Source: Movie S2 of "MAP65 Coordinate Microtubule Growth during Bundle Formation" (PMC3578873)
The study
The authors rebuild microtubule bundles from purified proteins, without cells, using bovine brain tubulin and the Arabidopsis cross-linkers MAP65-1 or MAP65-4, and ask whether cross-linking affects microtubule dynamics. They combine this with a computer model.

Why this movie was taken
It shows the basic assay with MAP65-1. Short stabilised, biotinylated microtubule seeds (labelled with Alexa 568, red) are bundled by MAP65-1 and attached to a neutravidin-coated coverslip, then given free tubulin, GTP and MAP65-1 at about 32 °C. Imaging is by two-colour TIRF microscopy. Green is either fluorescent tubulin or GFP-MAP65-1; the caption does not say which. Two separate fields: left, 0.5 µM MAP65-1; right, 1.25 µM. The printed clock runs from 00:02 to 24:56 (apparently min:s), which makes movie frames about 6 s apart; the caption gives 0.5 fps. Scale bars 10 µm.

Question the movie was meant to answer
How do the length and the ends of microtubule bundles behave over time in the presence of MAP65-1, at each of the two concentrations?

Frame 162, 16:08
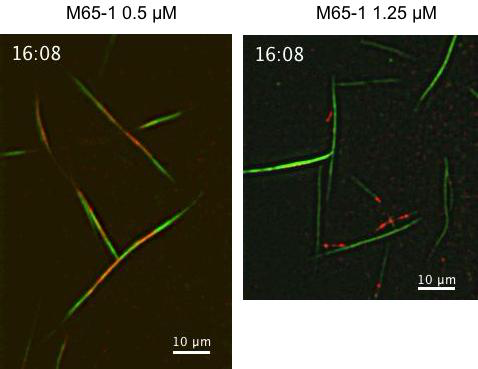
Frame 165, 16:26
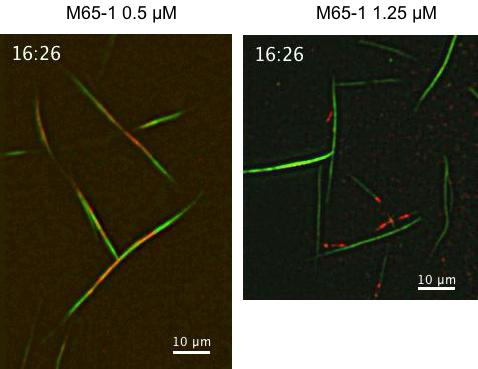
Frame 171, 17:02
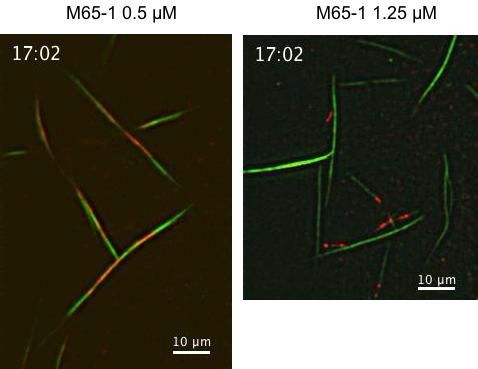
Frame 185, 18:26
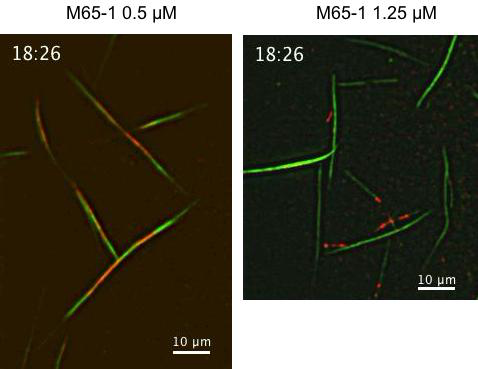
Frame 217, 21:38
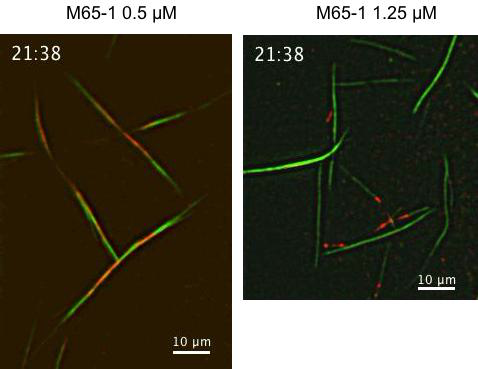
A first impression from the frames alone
A thick bundle turns through a large angle at a crossing and keeps the bend while later growth thickens along it. Seen: the initially nearly straight, transverse bundle curves as it reaches the upright bundle (15:38 onward), then emerges on the far side on a much steeper course. The strong body later occupies this bent path, and the bend persists to 24:56. Established: thick cross-linked bundles should be stiffer than single microtubules. Inference: a thin leading microtubule may have been deflected, perhaps by brief MAP65-1 alignment with the upright bundle, and surface adhesion then fixed its course. Lagging microtubules followed that path by cross-linking, so a transient event in one filament became the bundle's lasting shape. Pushing against an obstacle is an alternative. The notes reported the bend and the catching-up; the possible template memory is the added point.

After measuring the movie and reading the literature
A microtubule bundle stalls, bends, then crosses another
In one of eight collisions seen in this field, a thick growing microtubule bundle was held up for about ten minutes by another bundle, bent where it was stuck, then crossed over and kept growing along the new direction.

The count comes first. I scored eight contacts between a growing tip and another bundle in the 1.25 µM MAP65-1 field; only one left a lasting turn of tens of degrees. The upright crossed a thin bundle straight, and another bundle sat against the bright one for about 100 frames without a visible bend. What follows concerns one event. The tests its cause needs, force measurement and many collisions with and without MAP65-1, cannot be run on these files.

In that event a thick bundle grows almost horizontally into an upright bundle. It arrives at frames 85-98, and nothing appears beyond until about frames 190-195, ten minutes later. At the free plus-end rate plotted by the authors, 1.55 µm/min, an unhindered end would have crossed long before. Brightness short of the contact falls and recovers, compatible with leading tips shrinking and regrowing. While held, the last few µm turn from 13-15° to 21-25°, while the shaft upstream turns by about 1.5°. The shaft also shifts sideways by 0.2-0.4 µm, more than other structures in the field, though not only during the stall. When the end emerges it already points at 54°, and its distal part at about 62°. Pushing against the barrier is the likeliest cause, inferred from geometry; brief MAP65-1 alignment may have helped.

The reader's order is therefore partly wrong. The strong body bent while stalled; it did not copy a visible thin leader. Beyond the crossing, however, a faint leader does come first, and the body brightens along its path to within about 0.35 µm; the bend outlasts a partial loss of leader. Following is not special to crossings: another bundle turns with no visible barrier and later growth keeps its path. Coordinated growth within bundles, the paper's main result, would give this. It is not obligatory either, since a second filament left at 24° and disappeared. Fixation by the surface is poorly supported because the bundle kept shifting.

Without MAP65, one single microtubule paused 80-100 s at another, crossed, swung aside and shrank. A pause thus does not require MAP65. Whether the lasting turn does is unknown: one event of each kind, differing in thickness. The MAP65-4 movie offered no clear comparable collision.

The paper's figures that I opened show stills and length kymographs, not this event; its Discussion only speculates on obstacles. Stalling, bending and crossing at another microtubule are described in Arabidopsis cells. What remains is one clear example in a purified, cross-linked bundle with a turn that lasts.

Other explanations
(1) Brief MAP65-1 alignment with the upright. For: brightness on the upright's axis at y=149-151 rises from about 90 to 150-180 over frames 150-195 as the tip moves up it. Against: it leaves at 54°, not about 85°; the approach is steep, about 70°; shaft movement suggests pushing. About 25%, and it may act with pushing.

(2) A thin leader as template of the bend itself. Against: the strong body bends before anything is visible beyond. A leader hidden on the upright cannot be fully excluded, because the upright is bright. About 7%. For the far segment a leader does precede the body.

(3) Surface adhesion fixes the course. Against: heading near the crossing keeps rising after release, the far segment eases from 54 to 48°, and the shaft shifts. Partial adhesion not excluded.

(4) Intrinsic curvature. For: a bundle in the same field turns without a visible barrier. Against: the bend builds up at the contact during the stall. About 8%.

(5) Drift or display artefact. Controls are stable. The gap in the upright beside the bright bundle is probably a filtering halo; Methods state low-pass and flatten-background filters.

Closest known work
Nearest opened paper: PMC4715342. Arabidopsis cortical microtubules pause at other microtubules (mean 19 s, up to 80 s); in one example a loosely attached one stalls and bends, presumed due to continued polymerisation, and less attached ones cross over more. Same: stall, bend, crossing. Left as new: one purified MAP65-1 bundle held about 10 min, then crossing with a lasting turn that later filaments extend along.

PMC5079405 (opened by passages): review; microtubules buckle at rigid barriers and bundling adds pushing force (citing Laan 2008, not opened). Differs: rigid barriers.

PMC3578873 (source, opened): coordinated growth and obstacle speculation; no collision analysed.

PMC4790857 (abstract only): bends without barriers in cells.

Portran et al. 2013 on MAP65/Ase1 and microtubule flexibility is a memory lead; not found or opened, and it could narrow what is new.

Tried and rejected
Misplaced first crop and plots were not used. The ridge trace right of x=336 before emergence follows the upright or noise. Edge positions beyond s=86 are confounded by the upright, so far-side emergence was used. Whole-field drift rejected. Leader-first templating of the bend at the crossing rejected by order of events. A general rule that blocked bundles bend was tested by counting the other contacts and failed, 1 of 8. The 0.5 µM crossings were looked at but not scored: seeds and bundles there already touch or meet at shallow angles. The S1 contrast is n=1, a single microtubule, and cannot separate MAP65 from thickness.

